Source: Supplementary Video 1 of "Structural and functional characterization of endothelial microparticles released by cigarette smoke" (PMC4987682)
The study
The authors ask whether soluble components of cigarette smoke affect the shedding of microparticles (small membrane-bound vesicles) by lung endothelial cells, and study the make-up, mechanism of release and function of these particles using cultured cells, mice and human plasma.

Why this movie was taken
It is one of three time-lapse movies of living primary human lung microvascular endothelial cells, exposed to either ambient air extract (control) or cigarette smoke extract (5%, 1 h, or 2%, 30 min). Going by figure order, this is probably the air-extract control, but the file carries no treatment label, so this is not certain. Red is a plasma membrane-targeted RFP delivered overnight with a BacMam vector (CellLight Plasma Membrane-RFP). Single panel, no printed clock; frame interval and total duration are not given in the text available. The scale bar label is overprinted and hard to read, possibly 10 µm.

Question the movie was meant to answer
How do the plasma membrane, cell edge and cell shape behave over time under this exposure, and does any labelled material leave the cell?

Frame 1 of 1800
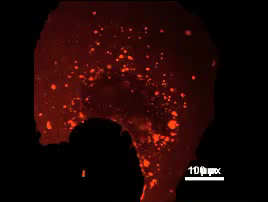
A lung microvascular endothelial cell lies spread on its substrate, its plasma membrane marked by membrane-targeted RFP. In the vessel wall such cells form a thin barrier, and they constantly exchange membrane between surface and interior: endocytosis brings it in, and recycling and secretion return it. Endothelial cells can also shed microparticles, which in other work bud outward after calcium entry, loss of lipid asymmetry and loosening of the cortical actin. The experiment asks whether exposure, probably to control air extract here, disturbs edge, shape or membrane retention.

At the start the cell is broadly spread and looks intact as far as the field shows; its far flank, part of its outer sheet and its stalk run out of view, so its full area cannot be judged. A thin, dim sheet reaches a smooth, rounded outer margin, while the opposite side is a concave arc with a brighter rim and one small spike, as expected of an edge under tension between adhesions. The RFP is concentrated in many intracellular puncta of varied size, crowded around a dim central region that is probably the nucleus. These are probably endosomes and lysosomes, perhaps with some reporter still in the secretory pathway; the largest could be aggregates from overexpression. No rounded blebs stand out along the margin. One labelled fragment lies in the cell-free space inside the arc, but a single frame cannot show whether this cell released it.

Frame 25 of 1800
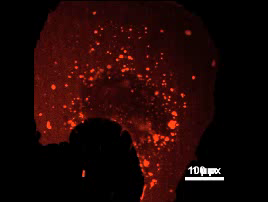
The cell did not visibly change over this interval. Its outer margin, the concave arc with its small spike, and every punctum I can follow keep the same position, and no bleb or labelled particle leaves the edge. The finer grain and extra faint specks across the sheet and over the dim central region come from the video encoding sharpening, so they should not be read as new vesicles or as more reporter reaching the membrane.

This stillness says little about the cell's physiology. In living endothelial cells, small endosomes usually jiggle or run along microtubules within seconds. Since even the smallest puncta are fixed here, the interval is probably very short, or a single acquired image is being held over several video frames. For the same reason, the labelled fragment staying put inside the arc does not show whether it is stuck to the substrate or where it came from.

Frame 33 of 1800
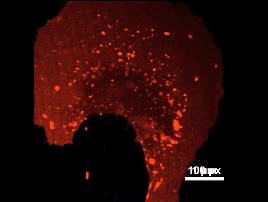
The cell is remodelling its membrane and edge, and the change arrives in one step, which confirms the earlier suspicion that each acquired image is held over many video frames. Most puncta and the isolated fragment shift together, so much of that motion is drift of the field rather than migration.

Relative to the fragment, the concave edge has drawn back toward the nucleus and its spike has shrunk to fine strands, probably retraction fibres left as actomyosin tension pulls the edge in. The outer margin has become more irregular, with slight outward spread in places, suggesting local lamellipodial activity. Puncta beside the nucleus have regrouped, as expected of moving endosomes and lysosomes, though a focus change could alter the size and brightness of some.

A small labelled spot now lies just outside the arc. Once drift is allowed for, its place was already empty space outside the edge in the previous image, so the edge did not simply leave it there as it withdrew. A bright punctum did sit on the edge close by, and the spot may have come from it, as a released vesicle or as membrane still on a thin, unresolved tether; it may also have come into focus. One new spot is not evidence of sustained shedding.

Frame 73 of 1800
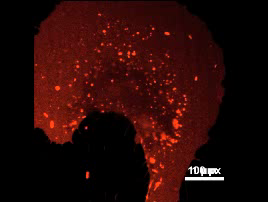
The cell is rearranging its margin piecemeal rather than moving as a whole: it spreads in some places and withdraws in others, all in one acquired step. The notched margin farthest from the stalk fills outward into a smoother edge, probably by lamellipodial actin growth. The crown of the concave arc creeps slightly closer to the nucleus, which fits continued contractile tension there. The net area lost or gained looks small.

The labelled spot inside the arc keeps its position relative to the isolated fragment while the nearby edge changes, so it is probably stuck to the substrate, as membrane left behind would be. It has not drifted off like a free vesicle, and no clear second particle has appeared.

Several small perinuclear puncta have rearranged or faded, whereas the largest peripheral ones barely move. This suggests trafficking of small endosomes alongside larger, less mobile lysosomes or aggregates, though small focus changes could explain some fading.

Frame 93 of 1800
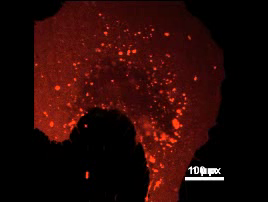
The cell draws in slightly along much of its edge, most clearly along the concave arc. On the outer side only the notch at the shoulder beyond the far flank fills further, probably through lamellipodial actin growth against new adhesions. The stretch next to it and parts of the margin opposite the arc withdraw a little, so the outward spread of the previous image has not continued as a general advance. The crown and far flank of the arc draw back, leaving fine fringe-like strands, which fits actomyosin tension peeling the edge from its attachments. Puncta beneath the nucleus now crowd against this edge, partly because the sheet there has narrowed.

The labelled spot inside the arc has shifted slightly toward the retreating edge, while the isolated fragment and large puncta hardly moved. This weakens my earlier reading that it is fixed to the substrate: it may be loosely attached or pulled by an unseen membrane tether. A second tiny spot now touches the edge, but has not clearly separated, so shedding is not demonstrated.

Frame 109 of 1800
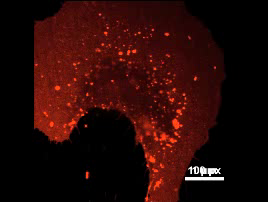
The cell shows no new behaviour over this interval. The outer margin, the concave arc and even the smallest puncta keep their places, so this is almost certainly still the same acquired image, and the stillness does not mean that trafficking or edge movement has paused.

The held image does resolve the cell's contracted edge a little better as the video encoding refines it. Short, fine strands project from both flanks of the arc into the cell-free space, roughly perpendicular to the membrane. They fit retraction fibres, thin membrane tubes still anchored to old adhesions after the edge withdrew, though filopodia could look similar. This supports the earlier reading of contractile withdrawal there.

No strand can be seen joining the labelled spot inside the arc to the cell, but a thin tether could be too dim to detect. The tiny spot at the edge has not separated, so shedding remains undemonstrated.

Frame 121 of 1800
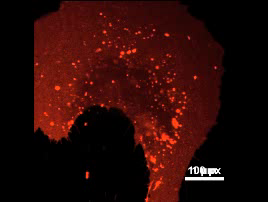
The cell keeps contracting along the concave arc. The crown draws slightly closer to the nucleus, leaving a small inward-pointing cusp that is probably held by a remaining adhesion while the membrane on either side retreats. The neighbouring lobe also pulls back into a more serrated edge, consistent with actomyosin tension on uneven attachments. The outer margin now fluctuates locally: one shoulder extends into a blunt corner while nearby stretches withdraw, so spreading there is not a steady advance.

The labelled spot inside the arc shifts again toward the retreating edge, while the isolated fragment stays put. This second step in the same direction favours a membrane tether over a freely released particle, though no tether is visible.

Many small puncta lining the crown have moved or faded, probably through endosome trafficking as the sheet narrows, although focus could contribute. The largest peripheral puncta barely move. No new particle has clearly separated from the cell.

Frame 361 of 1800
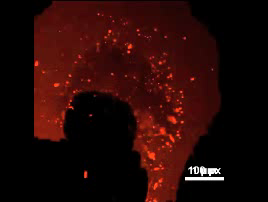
The cell keeps contracting at the arc's crown and along its far wall, while the stalk side switches from withdrawing to spreading. The crown draws in steadily, and the dim nuclear area moves the same way, toward the outer margin; each shifts about 3 µm if the scale bar is 10 µm. The nucleus may be pushed or drawn along as the arc contracts. The cusp persists at first, then thins to a faint strand and disappears, as if its last adhesion let go, which supports the earlier reading. The lobes at both ends of the arc lose their serrated fringe and become smooth and rounded, and the stalk-side lobe pushes into the gap, probably through renewed lamellipodial actin growth over old adhesions. On the outer side, the blunt shoulder corner is smoothed away and the margin from there down to the stalk withdraws by about 1 µm.

The labelled spot inside the arc moves gradually the same way as the crown, though more slowly, while the isolated fragment barely shifts. Directed motion suits a tethered remnant better than a diffusing particle, but no tether is visible. A dimmer speck now lies just below the crown, probably membrane left by the retreating edge. There are no blebs or sustained shedding.

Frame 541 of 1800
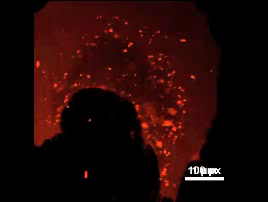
The cell is thinning its stalk by contracting the side facing the arc, while the opposite margin, just above the stalk, spreads. The stalk-side lobe reverses its earlier advance and withdraws in steps with a fine fringe, probably retraction fibres under actomyosin tension. Large puncta in the stalk now shift toward the nucleus and outer side, probably carried with the contracting cytoplasm. On the spreading side, a bright ridge forms, persists, then largely flattens as the edge moves outward, leaving a bright tip. This fits a lamellipodial ruffle, its folded membrane holding more RFP per area. The crown retreats only slightly and becomes a smooth, brighter rim.

The labelled spot inside the arc moves away from the crown while the isolated fragment stays put. This weakens my idea that the retreating edge pulls it by a tether; loose attachment or slow drift is as likely. A faint patch outside the retreating flank may be membrane left behind. No blebs or sustained shedding appear.

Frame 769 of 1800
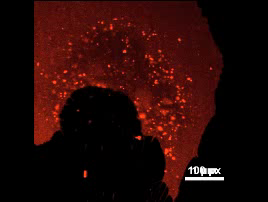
The cell is pulling its stalk in like a trailing tail. The side facing the arc retreats with fine fibres fanning from it, until the stalk tapers to a point. Its puncta move toward the nucleus, those farthest down shifting most while the isolated fragment barely moves, which fits actomyosin contraction drawing organelles and cytoplasm inward together. Two large bodies near the nucleus also dim, perhaps by leaving focus. Opposite the arc, the ruffle flattens, leaving a small spike, while the outer shoulder protrudes and partly withdraws with little net gain.

The faint patch outside the flank resolves into two small spots, then becomes one compact, brighter, elongated body beside the lobe's corner. It shifts away from the crown, toward the stalk. This looks like left-behind membrane rounding up as its anchors give way, though a tether or tip just out of focus is possible. A new speck appears beside the far flank and the original spot fades in place, so stray membrane is increasing slightly, without blebs or a visible release event.

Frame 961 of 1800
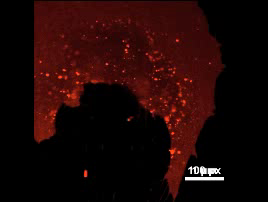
The cell loses much of its stalk-side lobe as contraction along the arc accelerates. The lobe's corner first withdraws slowly. In the last acquired step the flank then pulls back sharply and leaves fine fibres, probably because several adhesions let go together under actomyosin tension. Neighbouring puncta move with the edge, and the stalk narrows while its pointed tip stays anchored. The dim nuclear area keeps moving away from the arc. On the far flank, a bright, blunt lobe pushes into the gap just below the crown while the edge beneath it withdraws. The outer shoulder forms small spikes.

The compact body beside the lobe becomes clearly isolated as the gap widens. It then shifts toward the crown and becomes a dimmer, elongated remnant, while the isolated fragment stays put. Left-behind membrane on loosening anchors fits best, though an unseen tether is possible. Its reversal shows that the earlier shift toward the stalk was not steady drift. The original spot also shifts toward the crown in that step and almost vanishes, so both pieces may have come loose or left focus together.

Many puncta dim in that step, but the fragment and the sheet near the outer margin stay bright, favouring a focus change over reporter loss. No blebs appear.

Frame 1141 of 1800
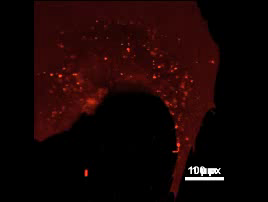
The cell is now partly closing the arc: its crown spreads into the gap while the stalk side keeps contracting. The far-flank lobe pushes across first, then a faint sheet fills the notch beside it, turning the angular crown into a smooth, broad curve. This is probably lamellipodial actin growth. The new sheet has a soft, dim edge, so it may be thin or lifted off the substrate. The lobe stays brighter, as a ruffle or thicker, folded membrane would, and the pocket beyond it fills too.

The stalk narrows around its anchored tip and its large puncta move toward the nucleus. A short, bent, bright strand remains at its inner edge beside one punctum, probably a retraction fibre or stretched membrane that could become the next remnant; it has not separated. On the outer shoulder, the spikes smooth away.

The elongated remnant dims strongly but stays visible in three more acquired images. It moves about 8 µm across the arc, if the scale bar is 10 µm, until it meets the advancing far-flank lobe, which then covers the place. The cell may have recaptured this piece of membrane, by a tether or by spreading over it, though loose drift out of focus could also have carried it there. The isolated fragment stays put. No blebs or sustained shedding appear.

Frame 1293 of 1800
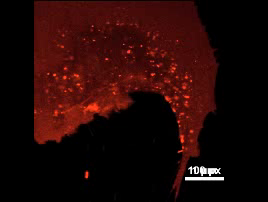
The cell is closing the arc mainly from its far flank, while the opposite side of its stalk also spreads. The flank's lobe first blurs and partly flattens, then advances beneath the crown as a broad sheet with a ragged front, probably through lamellipodial actin growth. Its bright core persists and stretches along the edge, fitting thick or ruffled membrane. Oblique streaks behind it could be membrane folds or ridges over actin bundles. The crown barely advances, but its soft margin sharpens along with the rest of the cell, so focus probably explains some of the earlier softness; brightness rises and falls between acquisitions, so reporter gain is not shown.

The stalk's lower part narrows to a thin tail, while above it the outer side fills into a blunt corner. Puncta line the contracting inner edge. The outer shoulder withdraws, leaving small spikes, probably retraction fibres.

The bent strand straightens into a short spur but stays attached, so it has not become a remnant. No labelled particle clearly separates.

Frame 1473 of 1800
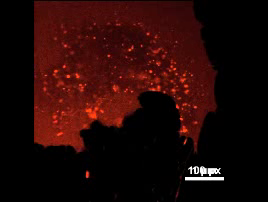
The cell lets go of its tail while pushing a new front into the arc from the far flank, so it now behaves like a cell with a leading and a trailing side. The thin tail persists at first, then collapses abruptly. The stalk ends in short points, and a faint strand remains along the tail's old track, probably a retraction fibre still anchored after contraction peeled the edge away. The stalk's lowest puncta are drawn up with it. The former spur now lies just beyond the cell body, apparently on a fine strand, so free release is not shown.

The far-flank sheet advances as two broad lobes with a notch between them, consistent with uneven actin growth, and puncta enter the new sheet. Its bright core breaks into a cluster of patches and spots as the oblique streaks fade. A collapsing ruffle would do this, perhaps with membrane taken up by macropinocytosis. The outer shoulder withdraws further.

Labelled membrane is thus left by tail retraction; no blebs or microparticle release are seen.

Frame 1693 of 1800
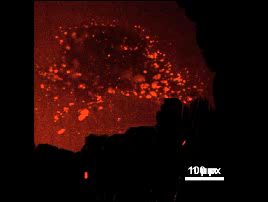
The cell completes its polarisation: the far-flank sheet advances steadily across the arc, and the stalk then collapses into the cell body. The sheet's lobes merge into one broad front, leaving only a narrow notch beside the old crown, probably through continued lamellipodial actin growth. A row of puncta still marks the former crown, as expected if thin, actin-rich lamella excludes most larger organelles. The stalk holds at first, then its outer side pulls back and the rest follows, leaving long parallel retraction fibres. Its puncta crowd beside the nucleus, probably swept in by actomyosin contraction, although sharper focus also brightens them. The outer shoulder retreats too.

Behind the front the bright patches first resolve into separate spots. One of them then grows over successive images to more than twice its area, and a smaller oval body nearer the edge enlarges as well. This could be macropinosomes or endosomes clustering and merging, but no single fusion is caught and focus may add to the apparent size.

The former spur stays almost in place as the cell withdraws, and is now clearly isolated. This favours membrane left on the substrate by retraction, though an unseen fibre could persist. No blebs or microparticle release are visible.

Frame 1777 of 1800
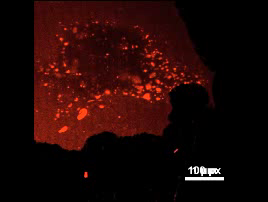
The cell finishes absorbing the stalk base while its new front turns toward the space the stalk left. The base pulls back quickly at first, then slows, and its jagged edge becomes a smooth concave arc lined by puncta. One tapered tip still holds at the outer corner, so tension is probably now borne by two anchor points. The outer margin also retreats. The advancing sheet keeps few large puncta, and its side facing the old stalk pushes out by about 3 µm if the scale bar is 10 µm, from nearly straight to an uneven bulge, probably by lamellipodial actin growth. Its lower front advances toward this corner but indents slightly elsewhere.

The large body behind the front changes little in size and keeps a lobed outline, so it looks like several endosomes clustered or partly fused rather than one smooth vesicle.

The former spur shifts about 3 µm and turns as the retraction fibres fade, while the isolated fragment stays put, so it was not firmly fixed. It moves away from the retracted stalk base but ends closer to the advancing sheet. It may have recoiled toward a remaining anchor when a fibre snapped, or drifted loosely. I see retraction debris, but no blebbing or sustained microparticle shedding.

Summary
The endothelial cell balances two forces: actin growth spreads its edge, while actomyosin tension pulls the edge off its adhesions. Membrane-targeted RFP marks the thin sheet and many internal puncta, probably endosomes and lysosomes. The movie holds 60 acquired images for 30 frames each, so frame numbers give order and relative pace, provided imaging was regular; real time is unknown. Sizes assume a 10 µm bar.

From frames 1 to 541 the cell withdraws along its concave arc, leaving fine strands, probably retraction fibres, while its outer margin spreads and retracts locally. From 541 to 961 the stalk narrows to a tail and its puncta are drawn inward. By 961 the visible footprint is about 18% below its early maximum; it then stays near that size. From about 900 a far-flank lobe, later joined by a thin sheet, pushes into the arc, probably by lamellipodial growth. The tail collapses by 1381 and the stalk by 1693, while the sheet advances across the arc. By 1777 the cell has a broad front and a retracted former stalk, so it has repolarised rather than rounded up or fragmented.

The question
The movie answers this partly. Most labelled membrane stays on a spread cell, partly outside the field, whose edge remodels continuously; its shape changes from stalked to broad-fronted (frames 1, 541, 1141, 1777). I saw no blebbing or sustained microparticle shedding. Some labelled membrane does lie outside the cell: a spot first seen at 33 where the previous image was empty, a body beside a retracting flank (541–961), and a spur that stays behind as the stalk withdraws (1473–1777). The last two fit retraction remnants, but no separation was caught directly, and some could be tethered. The isolated fragment was there from the start. Single vesicles below resolution, or out of focus, would be missed. In the two companion movies, also without treatment labels, cells mainly withdraw, and one leaves little but retraction fibres in view. One cell with uncertain treatment cannot show an effect of exposure.

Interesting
1. The retracting edge leaves labelled remnants, and one appears to return: it dims and crosses about 8 µm of the arc until it meets the advancing lobe (961–1081). Motile cells may thus both add membrane debris to microparticle counts and recapture some of it. In other cells, vesicles on retraction fibres detach when the fibres break (migrasomes, PMC5674152). I am fairly confident of the remnants, less so of release or recapture. Correlative electron microscopy, with migrasome (TSPAN4) and annexin V markers, could separate retraction debris from budded particles.

2. Bright, ruffle-like membrane behind the new front breaks into patches (1473); one spot there then grows to more than twice its area and becomes a lobed body, beside a smaller oval one (1501–1777). This could be macropinocytosis followed by clustering or fusion, since ruffles can close into macropinosomes (PMC8355319); thick folds or a focus change remain possible. Confidence is moderate to low. Fluorescent dextran uptake, with and without EIPA, would test it.

3. The contracting arc later becomes the leading side. The dim nuclear region moves about 10 µm away from it, steadily from about 91 to 991, then nearly stops as the new front takes over. In wound-edge fibroblasts actin flow from the leading edge moves the nucleus rearward through the LINC complex (PMC8043254). Here most of the movement comes before the front, so contraction of the arc may simply have pushed the nucleus. The timing is clear; the link is a guess. A nuclear stain, actin reporter and myosin or LINC-complex inhibition would test it.

